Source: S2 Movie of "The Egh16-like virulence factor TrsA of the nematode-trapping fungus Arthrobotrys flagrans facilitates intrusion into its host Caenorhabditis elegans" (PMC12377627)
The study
The authors study TrsA, a protein with a predicted signal peptide from the nematode-trapping fungus Arthrobotrys flagrans. Among other tests, they express its gene in the nematode Caenorhabditis elegans and examine the animals.

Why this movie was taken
It shows the picking of C. elegans expressing trsA, that is, handling an animal for transfer to a fresh plate. S1 Movie is the matching wild-type recording. The text cites both movies with the heat-shock experiment, in which trsA fused to mScarlet is driven by the hsp-16.48 promoter; larvae are heat-shocked at about L3 (37°C, 1 h) and checked 24, 48 and 72 h later. The exact strain, the hours after heat shock and the picking tool are not stated for this movie. Single greyscale view, apparently transmitted light, no fluorescence shown. The blue circle and cross are a fixed overlay, and the black side bars are not image. No clock or scale bar; frame interval and playback speed are not given.

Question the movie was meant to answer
How does a trsA-expressing animal respond physically to being picked, compared with wild type?

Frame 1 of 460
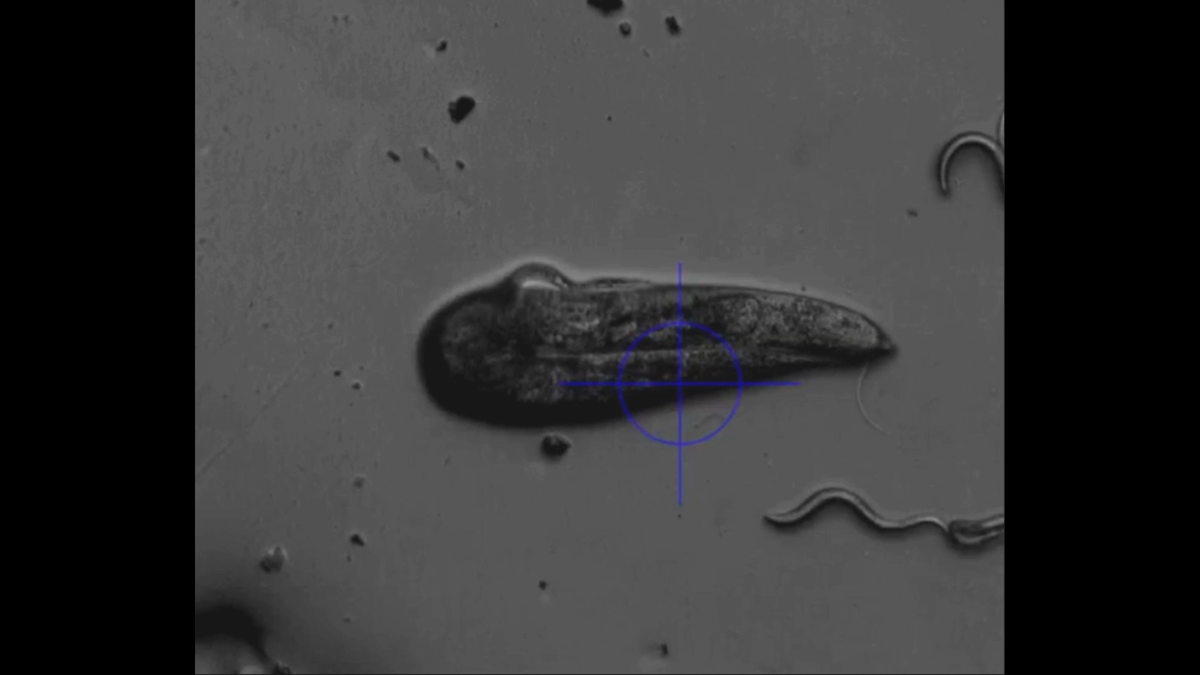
A nematode is a pressurised tube. Body-wall muscle pulls against fluid pressure held in by a flexible, collagen-rich cuticle that the epidermis secretes, so the animal can bend without kinking and normally survives being lifted. Touch neurons sense contact and normally trigger withdrawal. Here *C. elegans* carries fungal *trsA*, and picking tests both sides of this system: whether the animal reacts to touch, and whether its body wall withstands the load. If TrsA affects cuticle, epidermis, muscle or nerve, handling could expose it, though the response alone would not say which.

The large animal has not yet been visibly touched. Its granular contents, probably intestine and germline, are still enclosed by a continuous outline with no spill around it. It is unusually short and broad for an adult, and a lengthwise line divides it, so it is probably folded into a hairpin with the bend at the blunt end; a single swollen body is the alternative. The bulge near that end could be a protruding vulva, which lies at mid-body, or a local cuticle blister. Slender worms nearby, probably young larvae, hold ordinary sinuous curves. One frame cannot show whether the large animal moves.

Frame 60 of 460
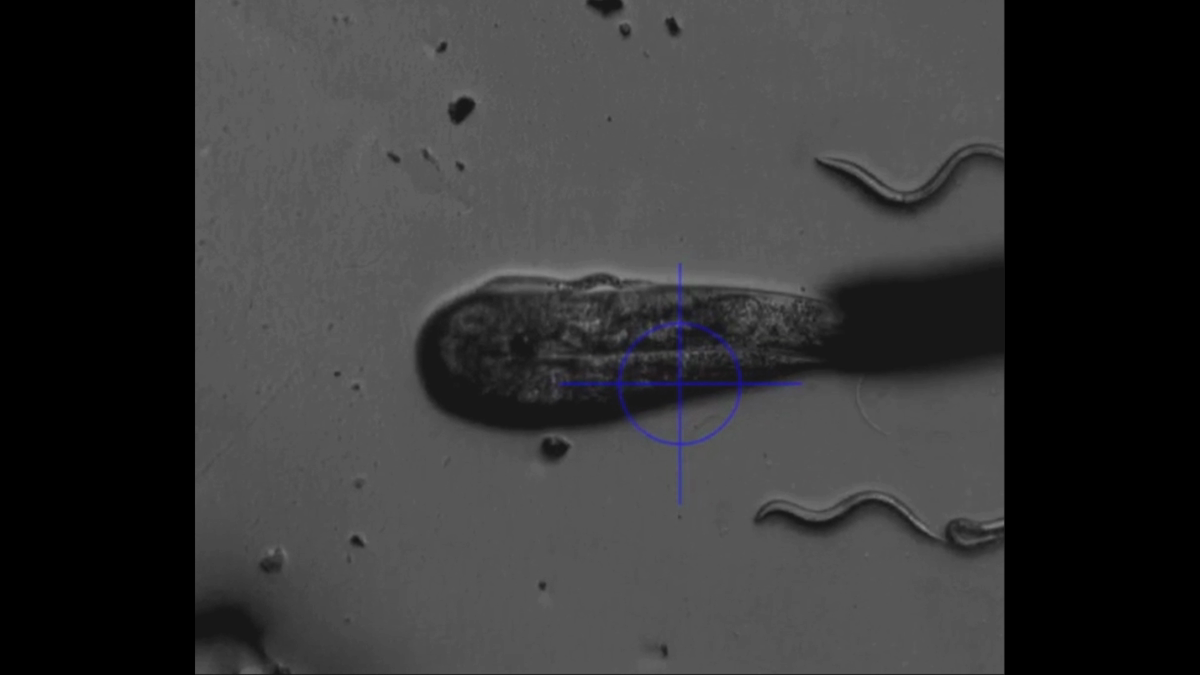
The large animal stays in place as the pick arrives, yet something in or against its body wall is moving. Before the pick reaches it, the bulge flattens and a lower bump appears farther toward the pointed end, while the internal texture near the blunt end rearranges. That weakens my reading of a protruding vulva or fixed blister. Shifting body fluid, local muscle contraction, a moving part of the folded body, or a larva moving inside or along it could each do this; the frames do not decide.

Both ends hold position until the pick covers the pointed one, and no withdrawal is visible by then. The blurred pick may still be above the animal, so its touch circuit may not yet have been stimulated. The outline that remains visible is continuous, with no spill. Nearby slender worms bend and one advances into view, so they can move on this surface; whether they express *trsA* is unknown.

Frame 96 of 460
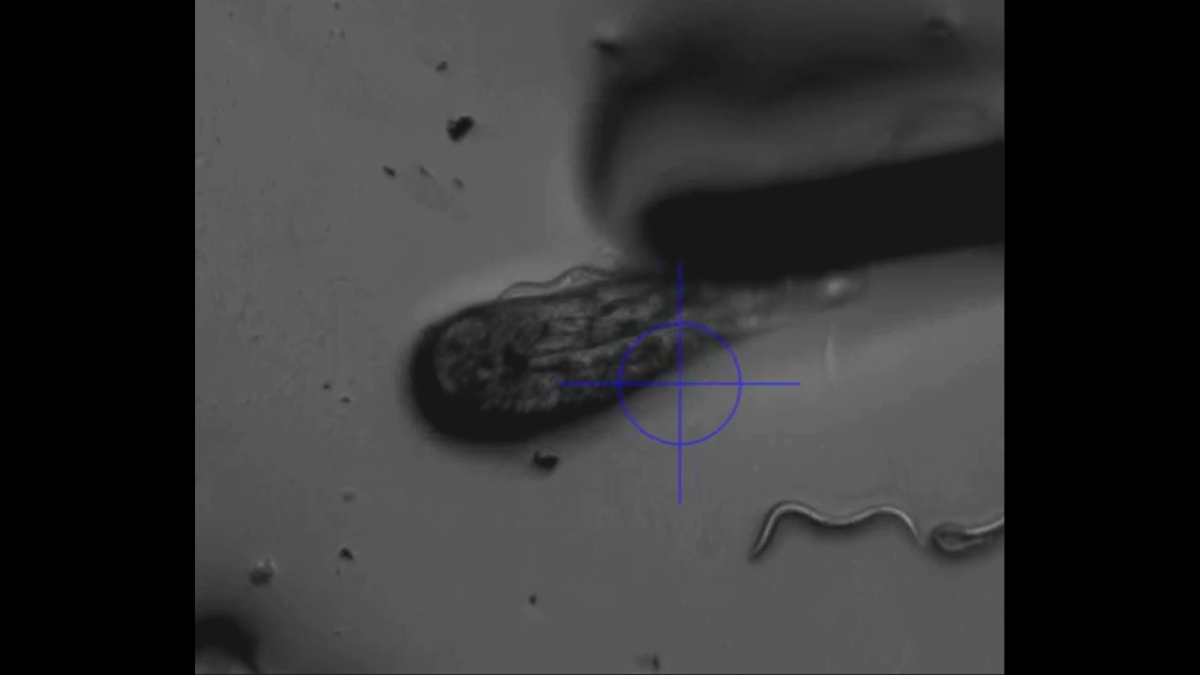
The large animal is being moved passively, and the movement shows that it is folded. As its pointed half tilts and shifts toward the pick, two separate ends part. The lower one tapers into a hooked filament, the hair-thin thread that has curved out beneath the pointed tip since the start, so it is probably the whip-like tail of an adult hermaphrodite. No bend travels along the body and it does not withdraw.

The pick first backs off, exposing an intact tapered tip, then seems to press the agar beside the animal and reaches its flank only at the end. Pointed-end blur and bright spots come with this surface distortion, so they are not evidence of leakage. Touch neurons could signal only from contact onward, and hidden contact leaves little time to judge a response; weak muscle, impaired sensation or a slow reaction all remain possible.

The edge near the former bulge becomes rippled before visible contact and stays so. Loose cuticle lifting from the epidermis, or a slender larva lying along the flank, would both look like this. The visible wall still encloses its contents. The lower slender worm reshapes its bends, so locomotor muscle works in at least one neighbour on the same plate.

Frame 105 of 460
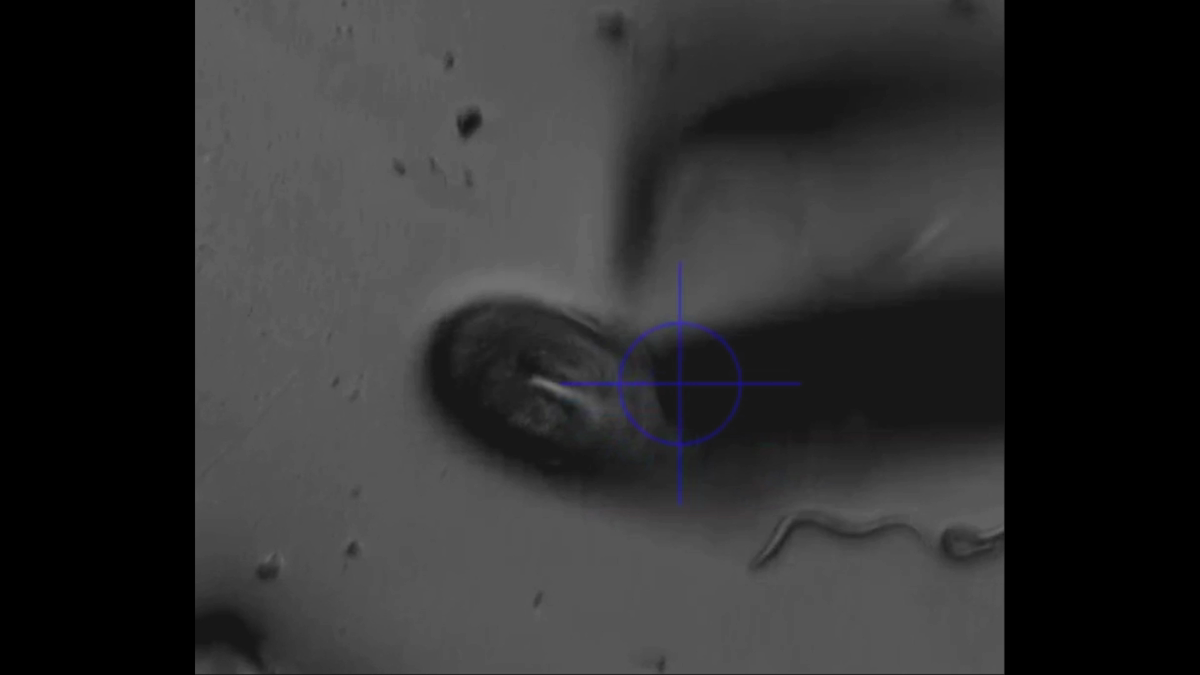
The large animal now takes direct load from the pick and yields passively. The pick sweeps across its pointed half and the whole body pivots about the blunt end, slowly at first and then sharply, always in the direction of the push. No bend travels along it and it does not pull away. Touch neurons have probably been loaded by now (in other work, six touch receptor neurons mediate avoidance of gentle body touch, PMC7010410), but nine frames at an unknown interval are too few to call sensation or muscle defective, and the pick could be pinning a weak attempt to escape.

The two limbs pivot together with the bright slit still between them, although their ends had parted just before. Moisture film, or the pick pressing on both, probably holds them side by side. The body now looks shorter and rounder, probably from tilting, defocus and cover by the pick. The visible cuticle still holds, with no spill; the hidden part cannot be judged.

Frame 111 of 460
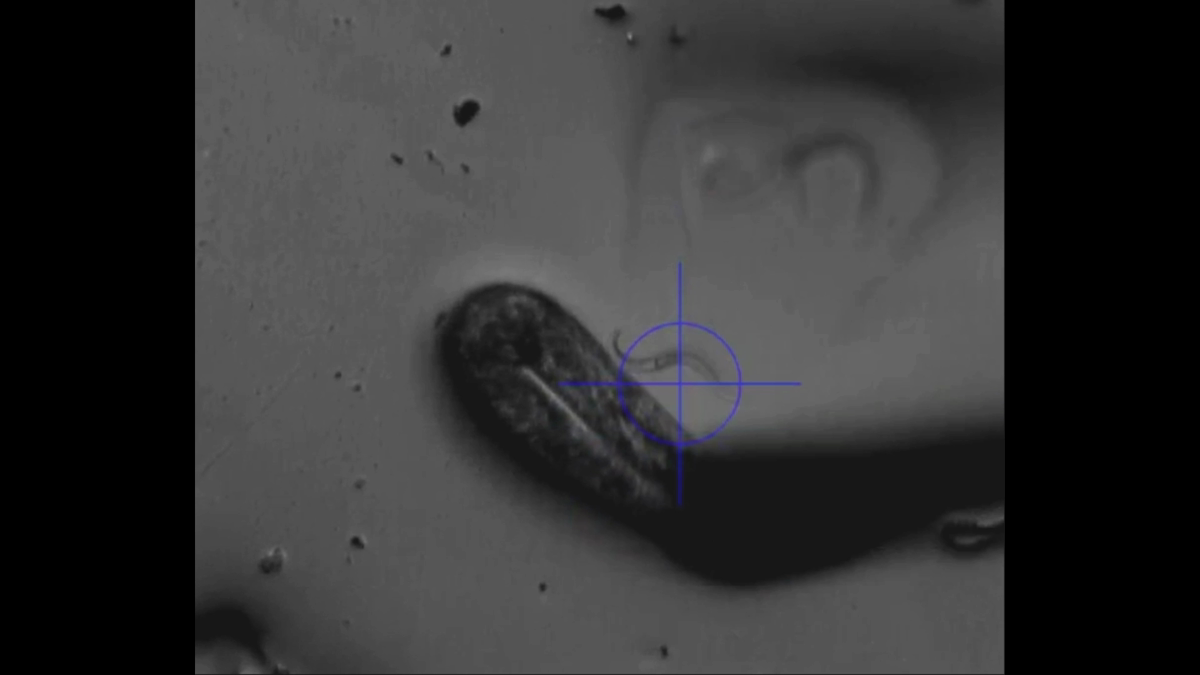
The large animal still yields like a passive, intact tube. Its body swings farther in the direction of the push, mostly in one abrupt step, then barely moves while the pick pauses. No bend travels along it even in that pause, although the hidden part could be pinned. Its blunt end hardly shifts, probably held by the moisture film on the agar.

As the animal comes back into focus it looks long again, so its earlier shortening was mainly tilt and defocus. Its granular contents stay enclosed. When the pick briefly uncovers the pointed half, the tip of the lower limb is tapered and unbroken, with no spill, before it is covered again. The two limbs stay side by side with the bright slit between them, as a folded body held by wet film would.

A slender worm emerges at the flank, making a larva lying there more likely than loose cuticle as the cause of the earlier ripple. The abrupt swing also brings the limb ends down onto the lower slender worm, which then changes shape against them, crawling or dragged by the fluid, before the pick hides it.

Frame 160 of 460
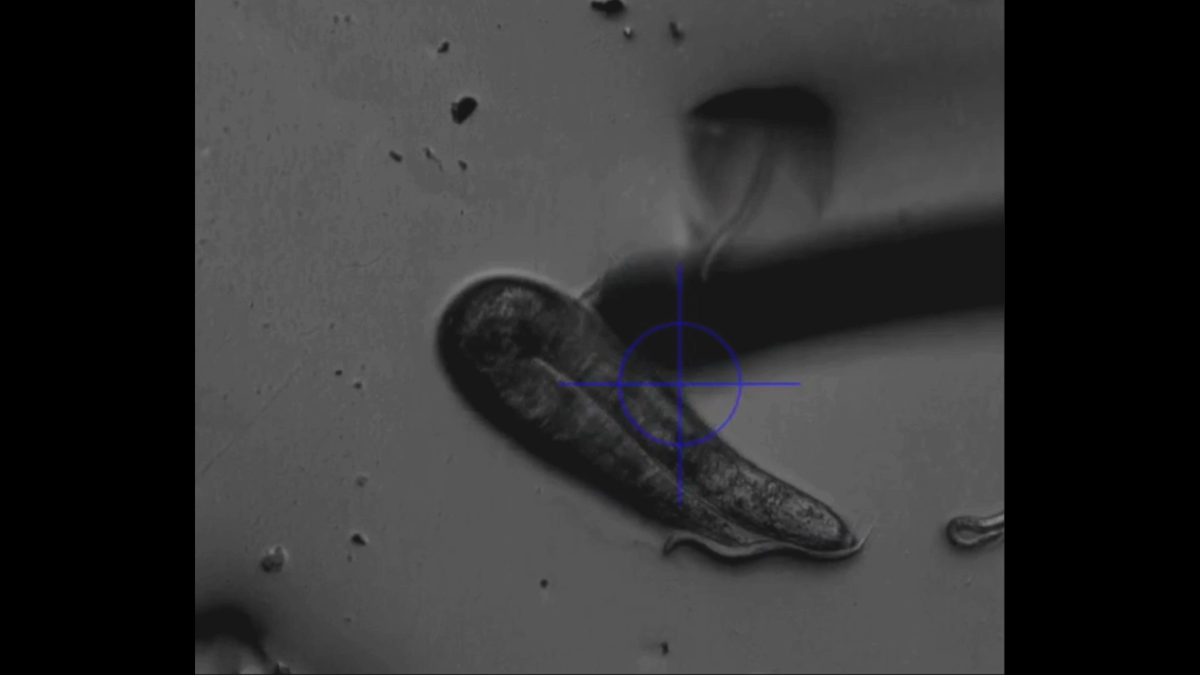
The large animal makes no escape even when the load is removed, so pinning can no longer explain its lack of response. After the pick lifts, it neither withdraws nor bends, although the whole body is free. It does change slowly: the end of the longer limb creeps toward the shorter limb by roughly a sixth of a limb's width and the slit between them dims, while the bend and the nearby agar stay in place. Wet film drawing the limbs together or elastic recoil explains such a slow, simple closing better than locomotion, though a weak contraction is possible. When the pick returns against the flank nearer the bend, the body barely shifts. Weak or paralysed muscle, failed touch signalling, death, or limbs held together by the film all remain possible. Its visible wall is intact, with granular contents enclosed and no spill.

Uncovered, the two limbs show separate ends, one longer and rounded, the other narrower and shorter, as expected for a hairpin fold.

The slender worms are active by contrast. The one on the flank curls, stretches and slides toward the bend, so a larva probably made the earlier ripple, and perhaps the shifting bump. Another creeps along the two ends, and a third bends and extends from the disturbed agar. The surface therefore permits movement, though their *trsA* status is unknown.

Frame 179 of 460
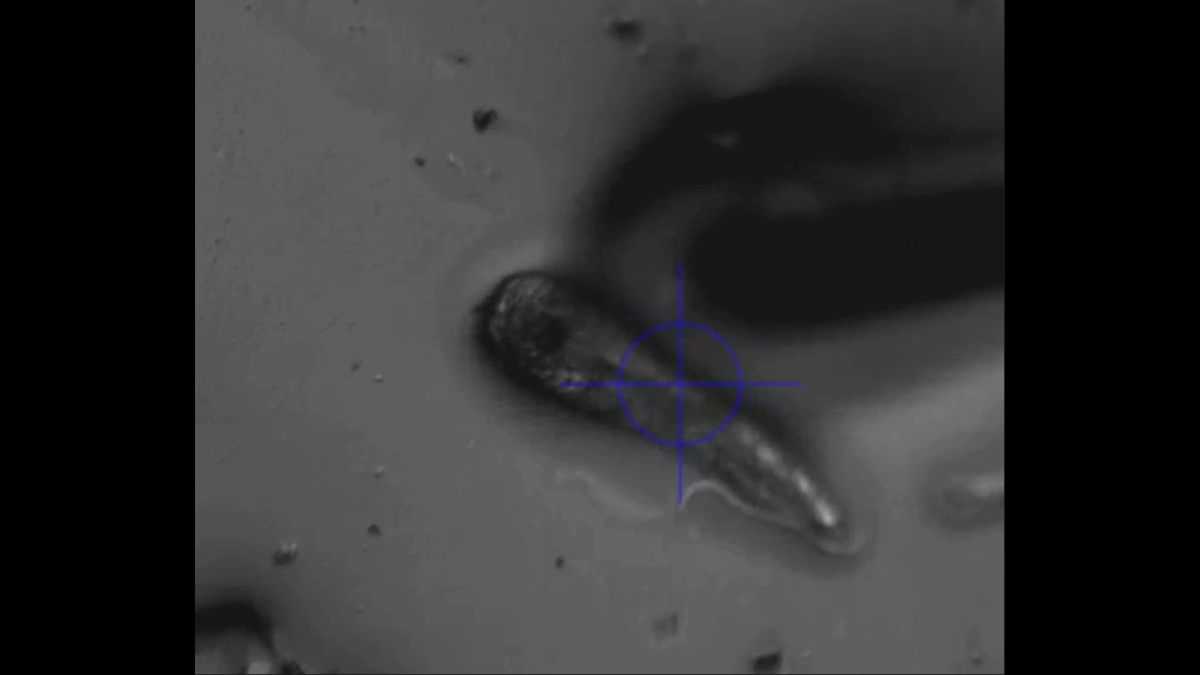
The large animal still behaves as a passive load. When the pick presses against its flank, then backs off and sinks into the agar, no bend travels along its body and it neither withdraws nor opens its fold. The bend shifts toward the pick in small steps, and much of that shift is shared by nearby agar debris, so the substrate is carrying the animal. The body also narrows and moves away from the line of its lower flank, probably rolling or tilting as the surface dips. Muscle contraction is a weaker explanation because the change follows the pick.

Bright patches in the pointed half appear with this tilt and defocus, and no spilled contents are visible. A small point on the rim of the bend could be a cuticle wrinkle or attached debris. The faint line left beside the flank may be the edge of the moisture film or another larva.

The slender worm at the ends mostly stays with the body. Blur hides whether it moves actively, and the one beside the pick disappears from view.

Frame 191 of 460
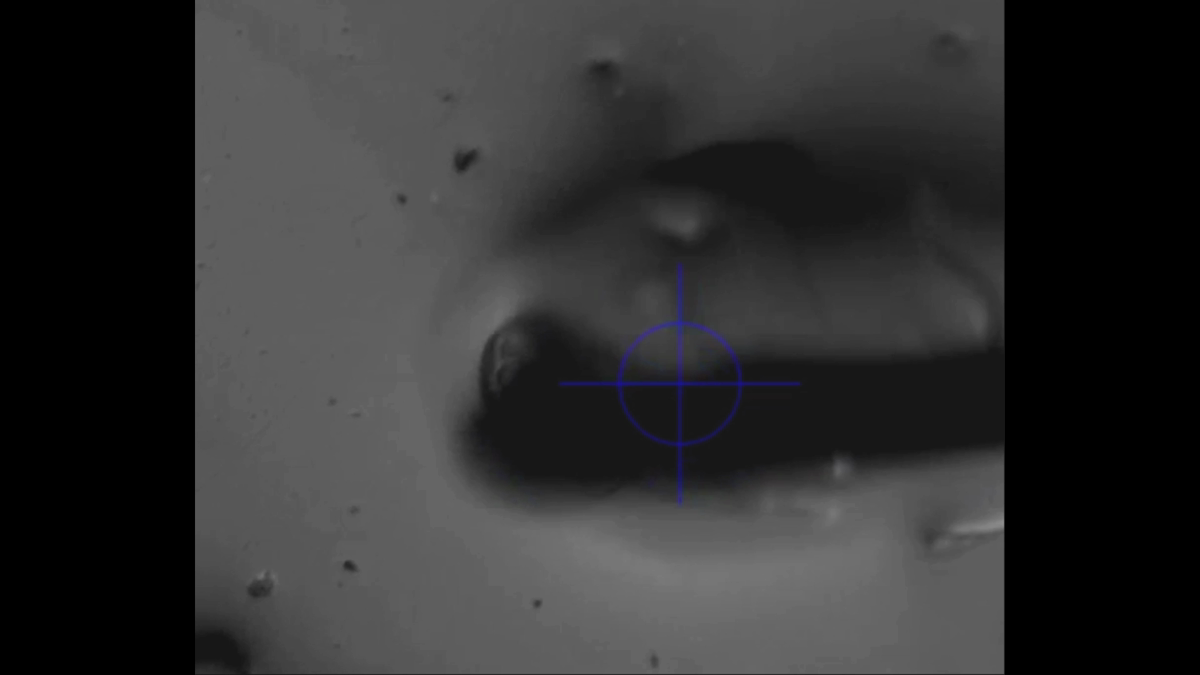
The large animal still takes load without answering it. The pick slides down over the folded limbs, holds, then sweeps farther across, leaving only part of the bend exposed. During the hold, that exposed bend keeps its rounded outline, with no contraction or travelling wave. Its overall shift closely follows the nearby agar debris, so substrate movement explains it better than muscle. Most of the body is now hidden, so a weak pull against the pick could go unseen.

The visible cuticle at the bend still encloses granular contents. The bright lines now crossing it could be wrinkles in a loaded or slackened body wall, but tilt, shadow and wet-surface refraction could produce them too. The bright tip of the pointed half shrinks to a spot as the pick covers and tilts it, which is not evidence of rupture.

A slender worm, probably the one that lay along the ends, projects from under the body into the film, then is lost from view at the last sweep. Crawling and fluid drag both fit.

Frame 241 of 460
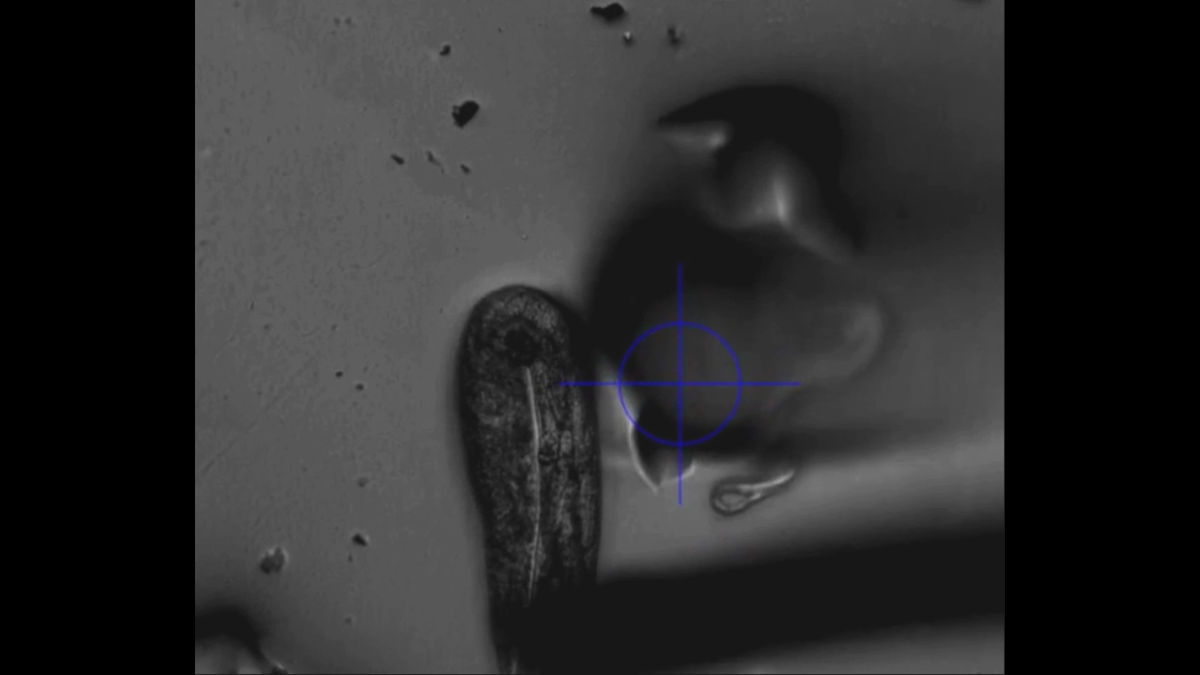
The large animal is still carried as a folded body, and once free it changes only slowly. As the pick sweeps, the limbs swing sharply around the bend, then stop when the pick moves off. While clear of it, the bend holds its position with no travelling wave, withdrawal or unfolding, even after this heavy handling. Muscle failure, lost touch response and death still fit, as do limbs stuck together by fluid.

A clear slit now separates the limbs almost up to the bend, strongly supporting the hairpin fold. The slit closes steadily to about a third of its width from around frame 213, well before the pick returns to the limbs, while the bend and nearby debris hardly shift. The limbs had also crept together after the earlier release. Wet film drawing them closed or elastic unbending of the body would do this without muscle; a weak, slow contraction is possible. Texture inside the limb beside the gouge also shifts as they close, perhaps from the limb rolling or from gut contents, or a larva inside, moving.

The bend is smooth again, so the bright lines seen there earlier were probably temporary wrinkling or optical. The visible body wall remains filled and unbroken, with no spill; the ends are out of view or covered.

A small looped form by the gouged agar, probably a larva, hardly changes shape, so not every neighbour is visibly active.

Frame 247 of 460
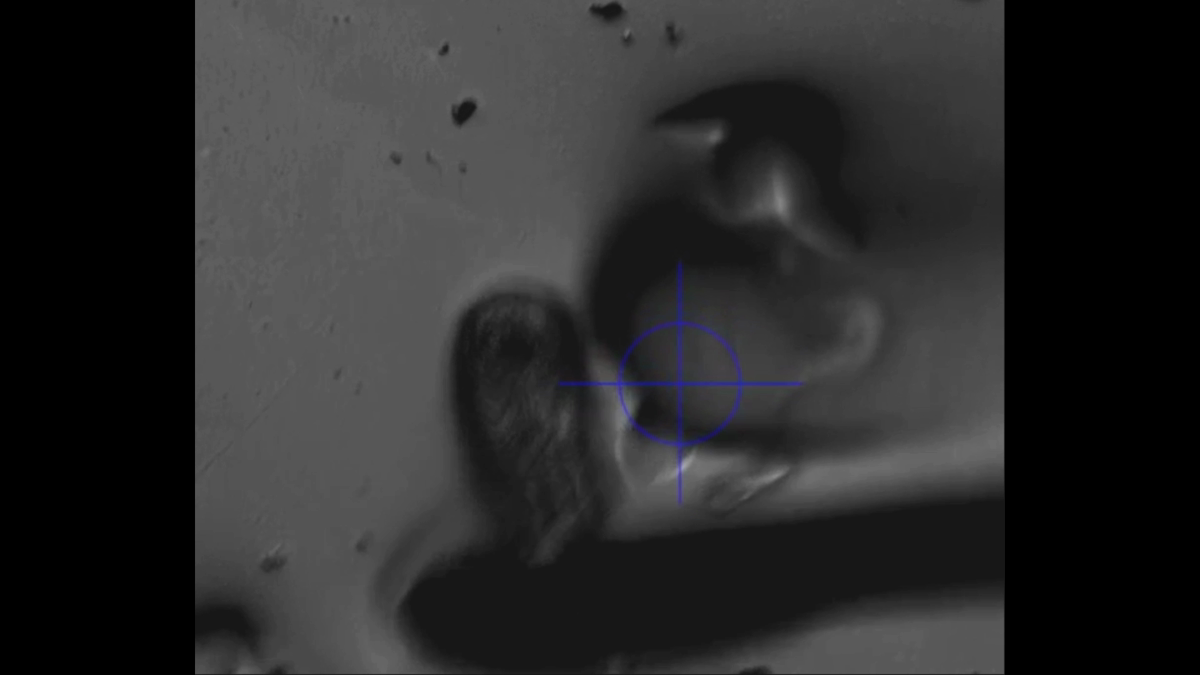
The large animal takes the pick across its folded limbs and again deforms without answering. It holds still at first, then the pick drives over the limbs in one quick step and stays there. The exposed limbs slant away from the pick's tip while the bend hardly shifts, so the body is skewing around a nearly stationary end. No bend travels along the animal and it does not pull back during the hold, although the covered part could hide a weak effort.

The slit between the limbs and the granular texture fade as the pick presses. The looped larva and nearby debris blur too, so the surface is probably dipping or tilting; this is not evidence that the limbs fused or their contents dispersed. The bright patch at the pick's edge is probably light refracted by wet film or strained body wall, but a small leak there cannot be excluded. The exposed wall still looks continuous and filled, with no obvious collapse or spreading contents.

